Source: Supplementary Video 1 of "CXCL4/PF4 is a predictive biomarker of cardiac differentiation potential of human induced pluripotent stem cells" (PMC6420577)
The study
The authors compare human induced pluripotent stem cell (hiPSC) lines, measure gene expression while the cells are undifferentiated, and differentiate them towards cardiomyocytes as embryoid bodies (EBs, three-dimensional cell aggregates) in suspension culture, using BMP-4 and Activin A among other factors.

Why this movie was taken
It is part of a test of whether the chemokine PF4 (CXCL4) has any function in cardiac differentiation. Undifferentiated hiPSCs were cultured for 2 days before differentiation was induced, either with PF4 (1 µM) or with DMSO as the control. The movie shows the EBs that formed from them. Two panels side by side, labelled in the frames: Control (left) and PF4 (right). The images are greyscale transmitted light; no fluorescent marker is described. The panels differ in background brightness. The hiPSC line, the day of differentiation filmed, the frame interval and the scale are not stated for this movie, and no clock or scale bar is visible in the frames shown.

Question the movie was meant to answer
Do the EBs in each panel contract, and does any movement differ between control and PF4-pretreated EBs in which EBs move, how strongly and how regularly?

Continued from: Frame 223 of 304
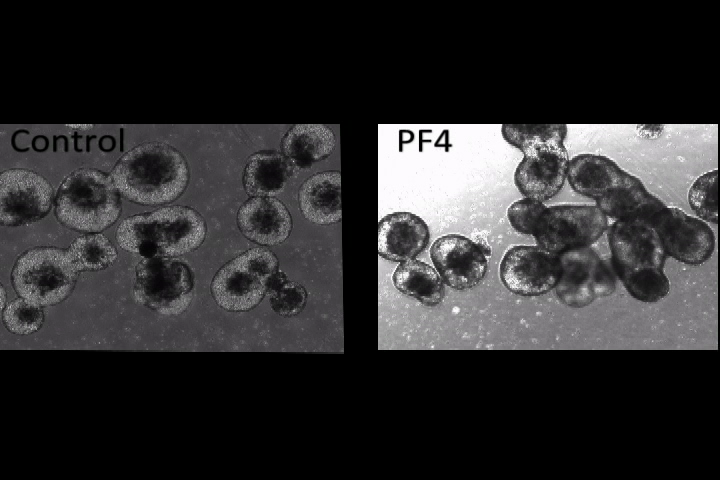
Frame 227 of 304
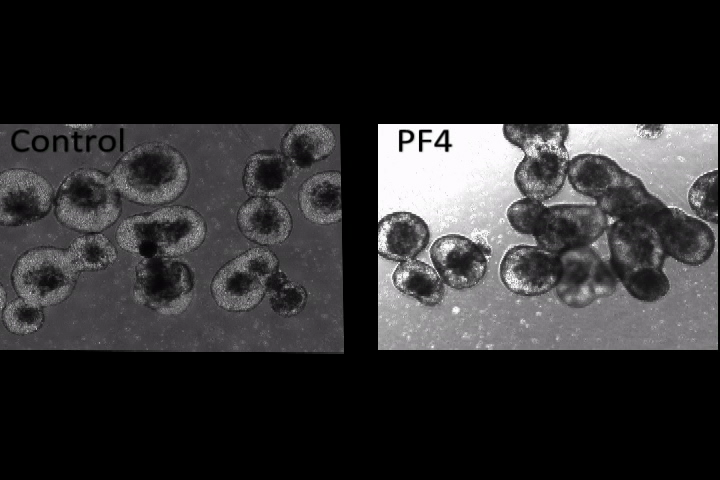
The fused PF4 cluster continues its recoil. In these four frame steps the large neighbour and dark lobe lose about half or more of their remaining displacement and the upper joined bodies follow, so most of the cluster is releasing as calcium leaves the cytosol and cross-bridges detach. The pale body has begun to return but keeps about three-quarters of its displacement. The rounded aggregate beside it is near its outward maximum, moved late, as in the first contraction.

The joined PF4 pair is almost back at rest. Among the controls, the necked chain is close to its maximum shortening, its three bodies moving together but in different directions, and the lobed aggregate is still part-way through relaxation.

The faint sharpening of the pale body's lobes is therefore part of a true recoil. Both PF4 and control tissue are in mid-cycle, and the difference at this moment is one of phase and extent, not of whether they beat.

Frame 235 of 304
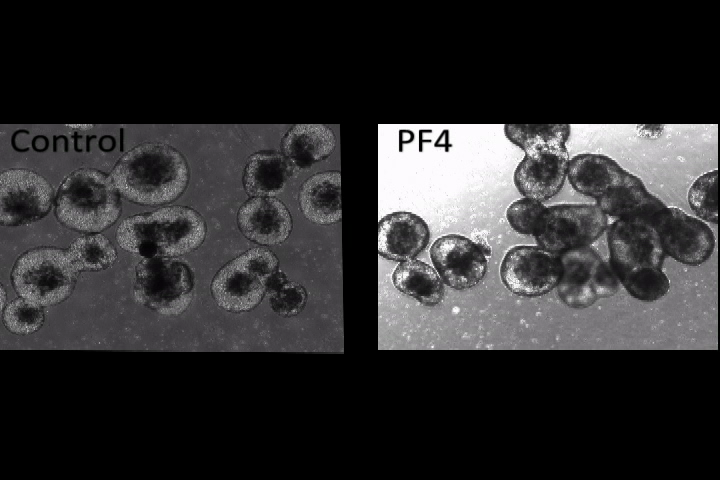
The pale body of the fused PF4 cluster recoils, the last large part of the cluster to do so. It passes half of its peak displacement near frame 231 and has lost two-thirds by 235. Its lobes regroup and its free edge becomes scalloped because it is relaxing, not contracting anew. The uppermost joined body and the aggregate beside the pale body also return, the latter most slowly. The same late recovery closed the first contraction, so slow relaxation or high compliance seems to be a property of this tissue.

The cluster has now completed two full contraction–relaxation cycles. Each held above half of its peak for about 17 frames in the central aggregate and about 25 in the pale body.

The controls are cycling too. The necked chain peaks at about frame 229 and starts to recoil, its smaller member first, and the lobed aggregate is nearly at rest. The joined PF4 pair is close to rest. A difference between the groups is therefore not that one beats and the other does not.

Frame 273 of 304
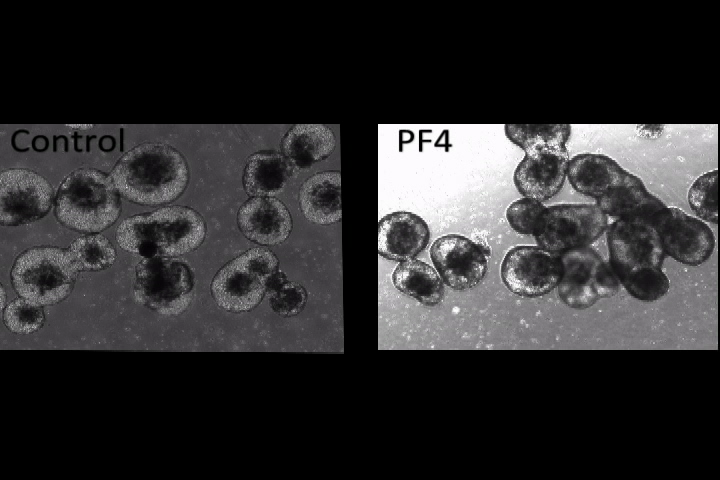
The last contracting embryoid bodies relax, and both groups come to rest. Among the controls, the necked chain, a large aggregate joined to a smaller one and touching a small body, finishes its recoil: the large aggregate is halfway back by about frame 237 and all three are settled by about 255. It was moving at the start of this interval, so its stillness later is a pause between beats and not a lack of muscle.

In the fused PF4 cluster, the pale body and the aggregate beside it complete their slow return by about frame 255. Its arrangement at frame 273, with darker lobes flanking a bright centre, is its relaxed form and resembles the rest shape at frame 121.

From about frame 255 to 273 no group in either panel contracts. Calcium should be low and most cross-bridges detached while pacemaker cells approach threshold again. The shared pause is probably coincidence, since the groups have fired at different times and do not all touch.

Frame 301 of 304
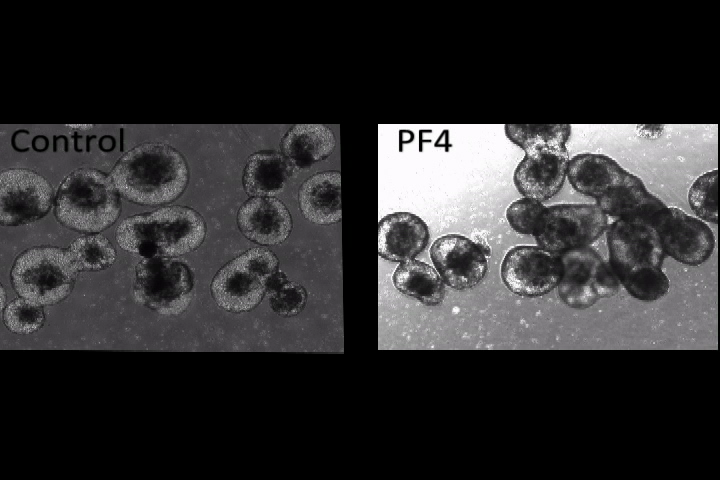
The joined pair of separate PF4 aggregates contracts once more. It begins at about frame 286, roughly 85 frames after its previous start, reaches nearly full shortening within five or six frames and is still contracted at frame 301. The two aggregates again move together across their narrow neck, in the same pattern as in their earlier beats, and the third separate aggregate beside them shifts a little, probably tugged. Repetition of the same movement by the same tissue is strong evidence for a pacemaker-driven patch of muscle.

The intervals between its starts were about 70 frames and then 85, after a wait of at least 131 since it was found contracted at the opening of the movie, so its rhythm is irregular.

The fused PF4 cluster stays at rest, now nearly 100 frames after its last start. The control chains are also at rest, with no new contraction since the necked chain relaxed. PF4 and control tissue both beat, with PF4 showing the largest movement in one fused cluster. Neither group keeps an even rhythm, and one field of each cannot show that PF4 caused the difference.

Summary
Embryoid bodies beat when their hiPSC-derived cells include enough coupled cardiomyocytes: depolarisation admits calcium, myosin pulls on actin, and shortening tugs attached tissue until calcium is cleared. No frame interval is given, so times are frame numbers.

Both panels beat. Among the controls, a dense-cored three-body chain contracts at about frames 2, 133 and 202. A necked chain is contracting at frame 1 and does so again from 129 and 213. A lobed aggregate with a small dark companion contracts near 78, 142 and 214, although near 142 the companion's own twitch is clearer. At least four control bodies show no repeatable shortening. With PF4, a joined pair of separate aggregates is contracted at frame 1 and fires again at about 132, 202 and 286. The fused cluster recoils from an earlier beat at the start, then contracts as a unit from about 52–54 and again from 204–205, recovering over some 40 frames each time. The two cluster beats have the same extent and order: central tissue peaks and relaxes first, the pale body last. They are separate beats and not replayed footage, since the PF4 pair is at rest during the first and contracted during the second.

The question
Embryoid bodies contract in both panels. The difference lies in which move and how strongly. The fused PF4 cluster moves nearly all of its joined bodies together, by about 2–5% of a body's width on average. The control groups move by about 2–3%, and the PF4 joined pair by about 2%, like the controls. PF4 tissue does not beat more often: the cluster starts two beats and the pair three, while each control group starts two or three. Regularity is poor in both. The PF4 pair's intervals run at least 131, 70 and 85 frames, the dense-cored control chain's 131 and 69. The cluster waits about 152 frames between beats, then at least 97 without another. The panels suggest a stronger, more unified contraction with PF4, but this rests on one large fused cluster. Unequal illumination, an unstated scale and no replicates mean that PF4 cannot be shown to be the cause.

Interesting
1. Nearly all bodies of the fused PF4 cluster start within two or three frames, yet relax in order, the central aggregate first and the pale body about ten frames later. Fused heart-cell spheroids can act as one electrical tissue [PMC5929561], so a single excitation probably crosses the contacts, and slow or passive tissue lags behind. I am confident of the movement, moderately so of the coupling. Calcium or voltage imaging with a gap-junction blocker would separate excitation from pull.

2. The lobed control aggregate moves in two distinct patterns. It shifts one way whenever the dense-cored chain beside it contracts, and another way when it contracts near frames 78 and 215, together with its small companion. The first is probably passive pull through contact, the second its own beat, so neighbours can be linked mechanically without sharing a rhythm. Confidence is moderate, because the shifts are small. Separating the bodies, or calcium imaging, would test it.

3. Rhythm is uneven within the same tissue: about 70 to over 130 frames between beats. If shown at 30 frames per second, this is about two to five seconds, inside the 0.3–7 seconds recorded from hiPSC embryoid-body clusters [PMC3396384]. Weak or competing pacemakers could cause it, as could temperature loss during filming. Confidence in the cause is low. Longer, timed recordings of many aggregates at controlled temperature would show whether PF4 changes rate or regularity.

